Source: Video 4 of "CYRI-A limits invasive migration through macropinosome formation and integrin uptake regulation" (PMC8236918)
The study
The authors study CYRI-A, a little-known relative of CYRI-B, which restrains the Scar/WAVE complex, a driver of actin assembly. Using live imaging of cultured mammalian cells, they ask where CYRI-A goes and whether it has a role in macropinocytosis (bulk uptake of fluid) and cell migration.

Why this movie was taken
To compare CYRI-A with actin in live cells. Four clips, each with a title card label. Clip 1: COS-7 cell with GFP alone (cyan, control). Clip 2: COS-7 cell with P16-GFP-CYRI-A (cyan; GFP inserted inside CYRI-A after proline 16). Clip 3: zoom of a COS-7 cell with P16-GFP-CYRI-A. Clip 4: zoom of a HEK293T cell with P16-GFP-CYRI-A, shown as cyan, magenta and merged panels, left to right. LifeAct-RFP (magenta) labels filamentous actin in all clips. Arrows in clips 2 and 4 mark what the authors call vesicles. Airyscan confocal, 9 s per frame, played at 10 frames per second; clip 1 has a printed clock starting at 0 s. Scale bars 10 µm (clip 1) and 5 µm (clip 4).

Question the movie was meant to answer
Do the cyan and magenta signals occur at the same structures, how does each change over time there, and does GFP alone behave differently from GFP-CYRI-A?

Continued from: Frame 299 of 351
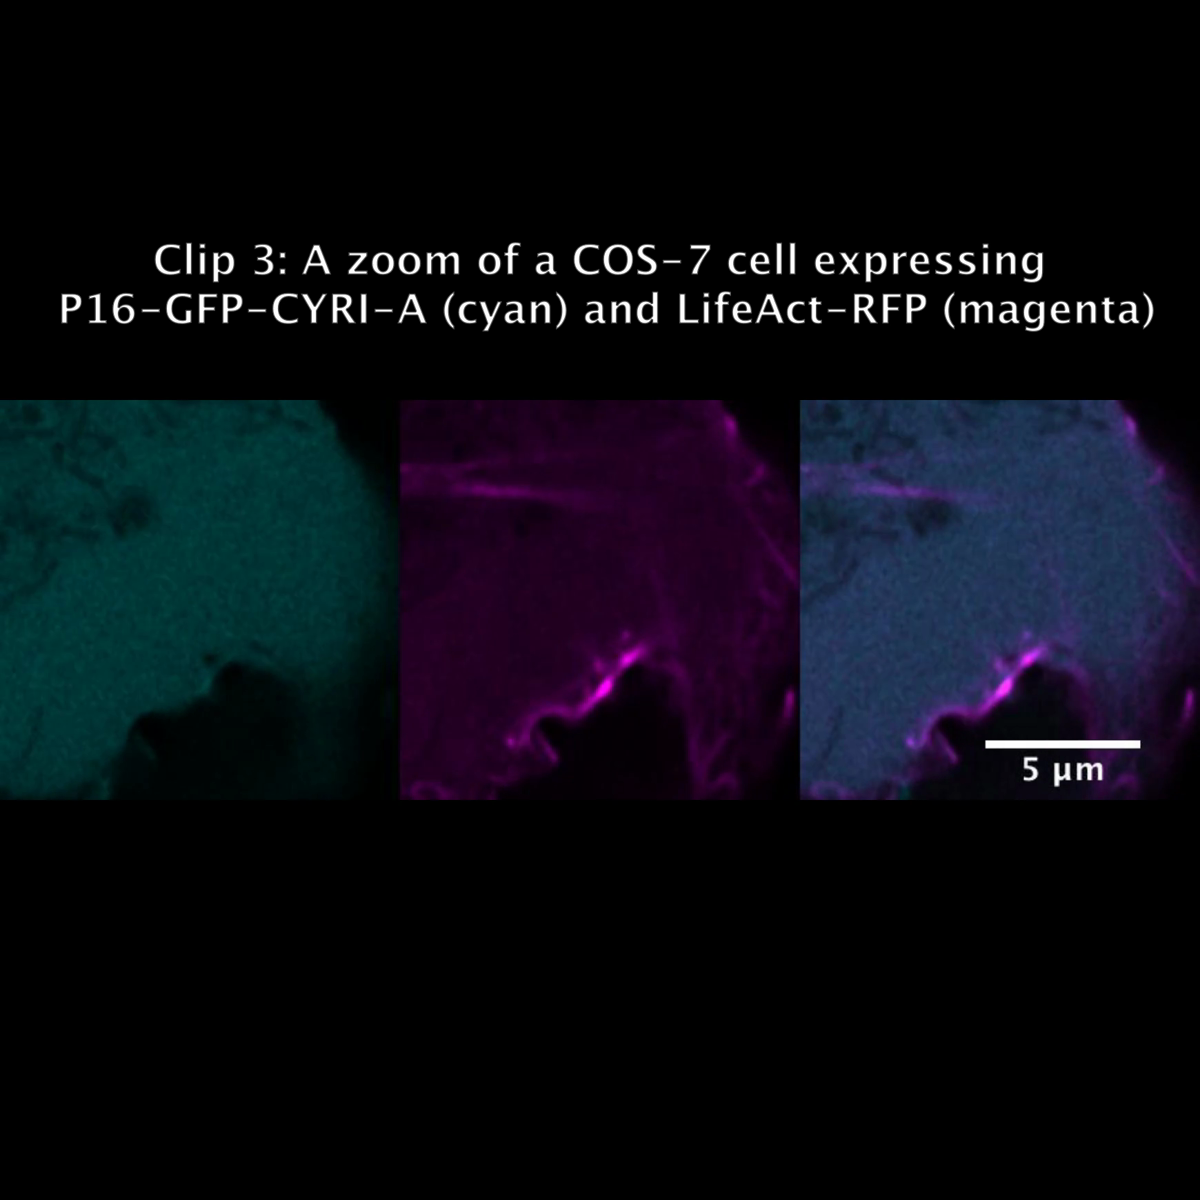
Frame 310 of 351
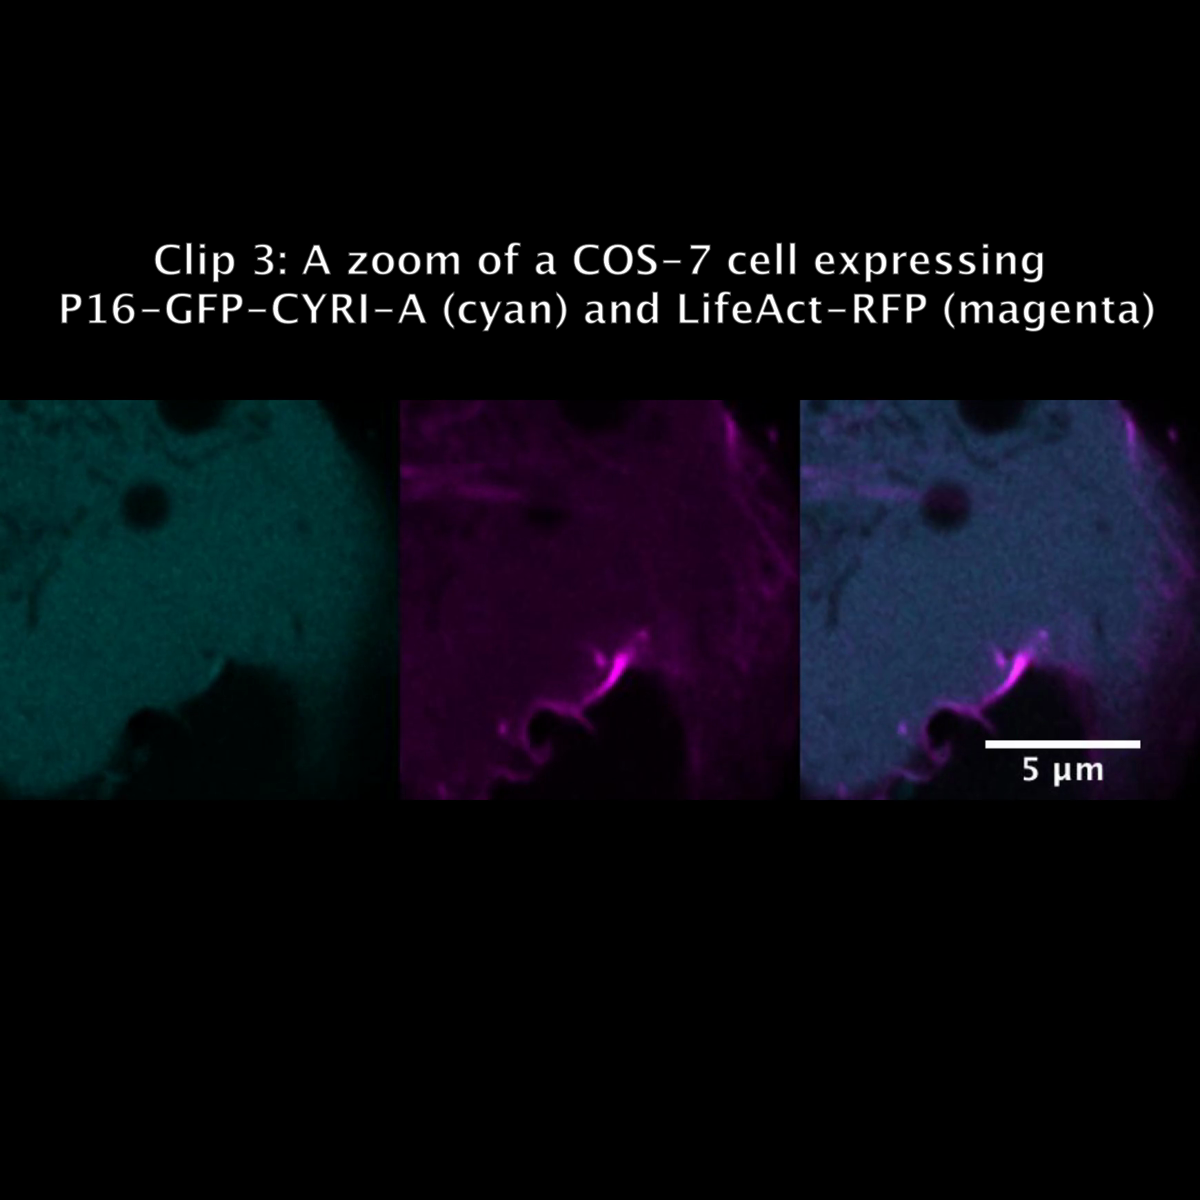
Actin is shaping a new cup-like fold at the edge. The LifeAct-rich fold already curling at 792 s wraps further around a pocket of outside fluid, and by 873–891 s an arm reaches across much of its mouth, with only faint CYRI-A nearby. If it is a macropinocytic cup, actin builds it before strong CYRI-A enrichment; I see no closure.

Deeper in the cell, the faint vacuole at 792 s sharpens within about 45 s into a round lumen roughly 1.5 µm wide, while another large vacuole comes into view further in. The same vacuole has moved in and out of focus before, stress fibres dim over the same period, and ordinary swelling would hardly be this fast, so a change of focal level is the simplest reading. Neither vacuole regains CYRI-A or a LifeAct coat, consistent with macropinosomes past their CYRI-A stage. The sharper one is more probably the older round vacuole than the fused compartment, whose fate stays unknown.

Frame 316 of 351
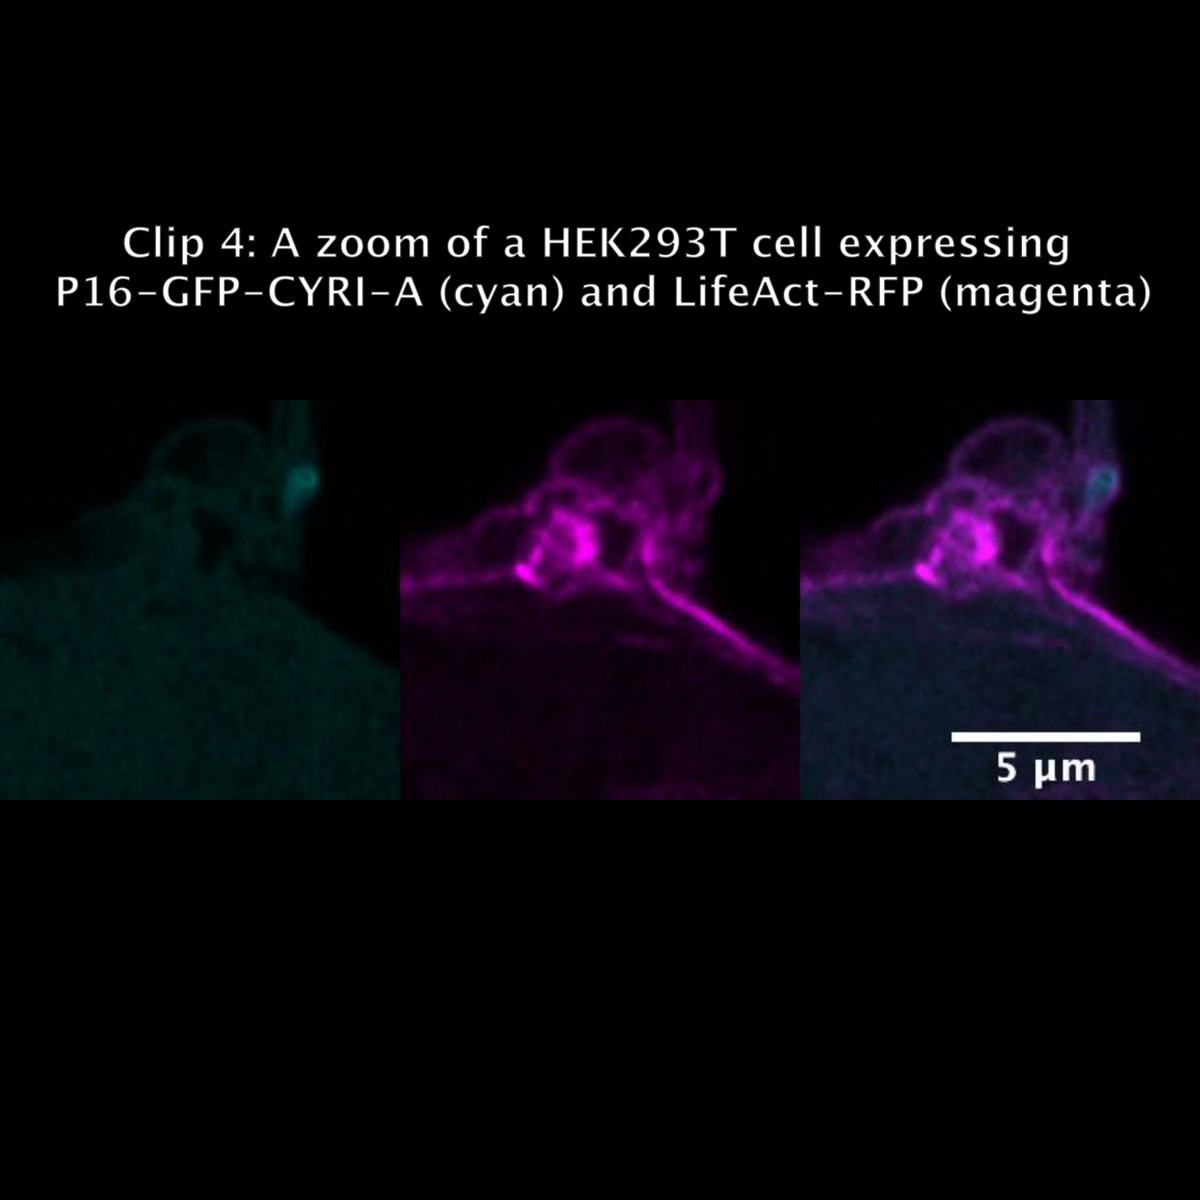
A different cell type, HEK293T, is folding a cluster of actin-rich ruffles out from its edge, the kind of site where macropinosomes could form. LifeAct lines thin looping walls, including a dome about 3 µm across with an interior dimmer than the cell body in both signals. That dome is probably a ruffle or cup around outside fluid, although a thin bleb cannot be excluded. LifeAct is densest around a rounded compartment at the base of the cluster, whereas the smooth flank carries a continuous actin cortex.

CYRI-A concentrates elsewhere, on a small ring about 0.6 µm wide with a short tail, on the outer side of the cluster beside a thin process. LifeAct is only modest there, and the actin-dense compartment has no obvious CYRI-A coat. CYRI-A therefore selects particular membranes in this cell type too. The compartments could be at different stages, with actin preceding CYRI-A, but one frame cannot order them or show whether the small ring is sealed.

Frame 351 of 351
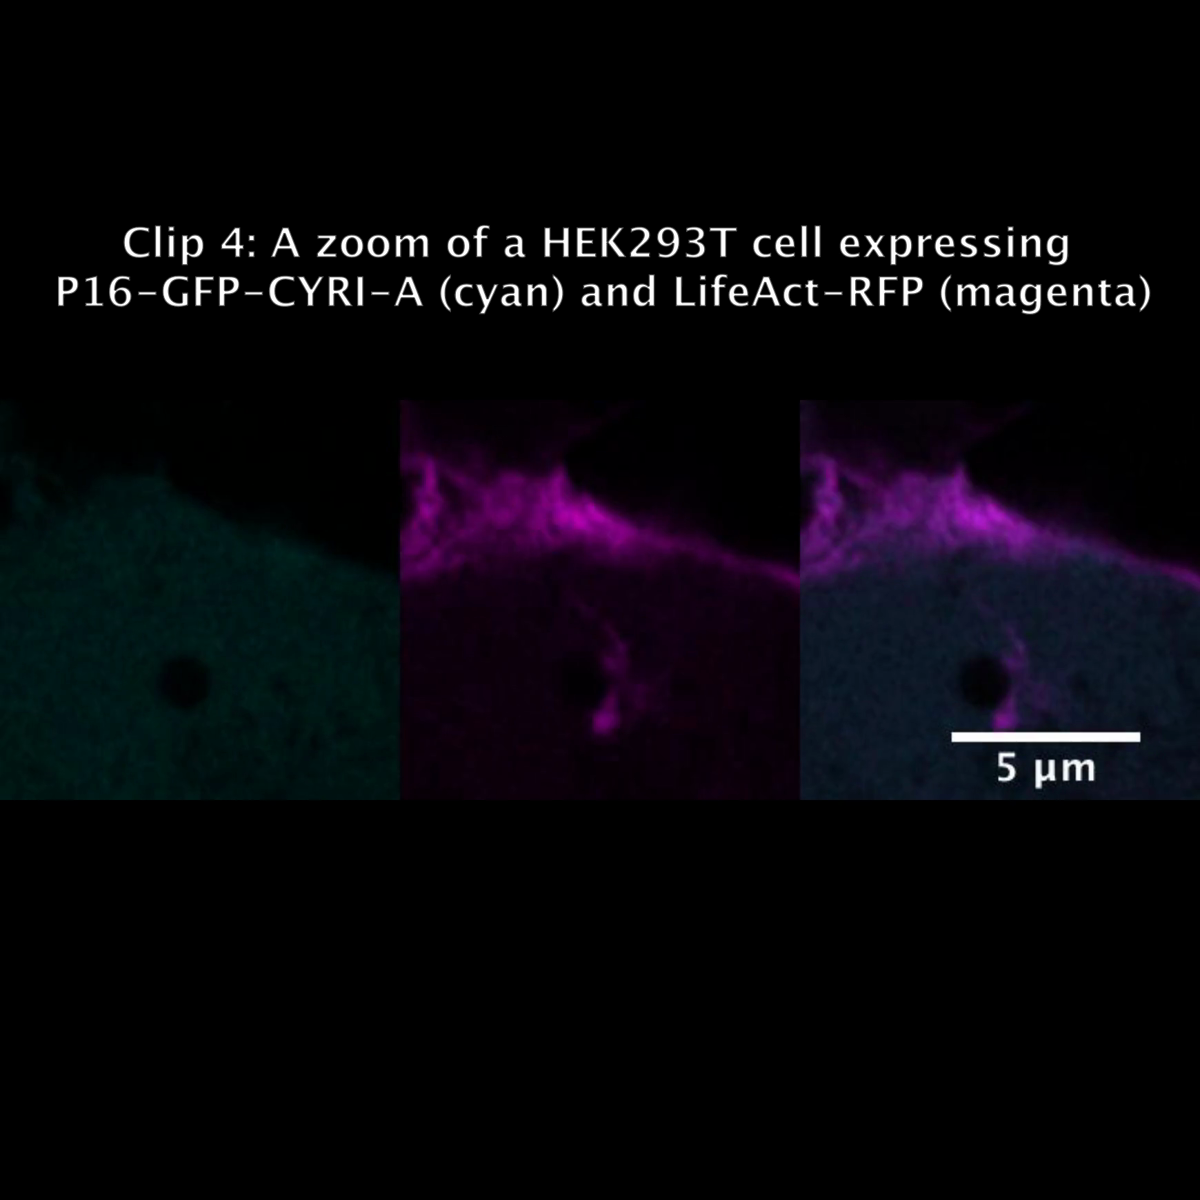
The HEK293T cell takes up fluid in a clear sequence: actin builds the compartment, CYRI-A coats its membrane as actin falls, and the coat is then lost. The dome on the ruffle cluster narrows and dimples inward until, by 54 s, LifeAct encloses a roughly 2 µm dark lumen with a dense actin patch on its inner side and no CYRI-A enrichment. CYRI-A first shows at 72 s, is more than twice the cytosolic level at 81 s and about four times at 90 s, and a smaller attached compartment joins it. LifeAct on the inner side falls to about a quarter over the same 36 s but stays bright in adjacent ruffles, so bleaching cannot explain the loss. The coat fades by 135 s and is gone by 144 s, so CYRI-A stays about a minute while the vacuole moves inward. I see no moment of sealing.

A second group repeats this. A pair of CYRI-A rings forms under the ruffles at about 155–215 s, and by 234 s one uncoated vacuole lies in their place, probably after fusion. A separate small CYRI-A double ring at the edge becomes a compact spot by 234 s and is gone at 315 s. LifeAct strands reappear beside both vacuoles, perhaps endosomal actin or a propelling tail.

This order fits CYRI-A restraining Rac1–Scar/WAVE after actin has built the vesicle, though correlation alone does not prove it.

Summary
These cells use actin to fold ruffles that can trap fluid, and CYRI-A joins some of the resulting vesicle membranes for a limited time, usually after actin. In the control COS-7 cell (0–891 s), ruffles turn over within minutes while tension bundles hold the outline, and free GFP coats no vesicle. In the second COS-7 cell, CYRI-A marks tubulating membrane beside ruffles and two vesicles near the opposite edge; one gains and loses CYRI-A repeatedly, about every 2.5 to 3 minutes, through the whole clip. In the third, two CYRI-A-coated compartments touch by about 160 s, lose and regain CYRI-A, open into one at 378–387 s, and are uncoated by about 405 s. In HEK293T (about 0–315 s), a dome becomes a LifeAct-lined compartment by 54 s, gains CYRI-A from 72 s as LifeAct falls, and is uncoated by 144 s. This order fits CYRI-A restraining Rac1–Scar/WAVE once actin has shaped the vesicle, as CYRI-B does by competing for Rac1 (PMC7955166). No sealing was seen.

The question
Partly answered. CYRI-A and LifeAct do meet on the same vesicles, but usually peak at different times. HEK293T frames 322–332 best show actin first, CYRI-A next, then neither. Frames 106–205 show the order repeating on single vesicles: LifeAct led CYRI-A by about 45 s in one cycle and 150 s in another, but at 792–837 s the two rose together and LifeAct stayed high. Frames 225–230 show LifeAct returning just before CYRI-A in the third cell. Actin bundles and large vacuoles lack CYRI-A enrichment. Free GFP clearly differs: it stays diffuse through frames 1–100, even on a LifeAct-rich crescent, sharing only folded ruffle rims with LifeAct. One control cell, imaged in a different plane and with little visible uptake, limits that comparison. The movie cannot show that CYRI-A causes actin loss.

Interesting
1. In the second COS-7 cell, one vesicle shows CYRI-A peaks near 27, 207, 342, 513, 690 and 837 s, with LifeAct rising in some of the gaps. Delayed negative feedback could produce this, resembling repeated actin flashes on phagosomes (PMC2920849). Confidence in the cycling is high from about 120 s, when the vesicle can be followed continuously, and low for the cause, because LifeAct sometimes stays high with CYRI-A. Volumetric imaging with an active-Rac1 sensor, with and without CYRI-A, would test it.

2. CYRI-A-coated membrane beside ruffles repeatedly changes between rings, tubules and clusters. It could be a macropinosome returning membrane to the surface, or an invagination still open. I am confident of the remodelling, not of its identity. A fluid dextran pulse, a surface-quenchable dye and sorting-nexin markers would distinguish these.

3. In the third COS-7 cell, CYRI-A is brightest just before two compartments open into one and gone within half a minute afterwards, without a full actin coat returning. Loss of active Rac1 or a change in membrane lipids could release it. Confidence is fairly high for fusion and low for mechanism. Imaging Rac1, phosphoinositide and Rab5 sensors, and blocking fusion, would show whether fusion or maturation sets the timing.

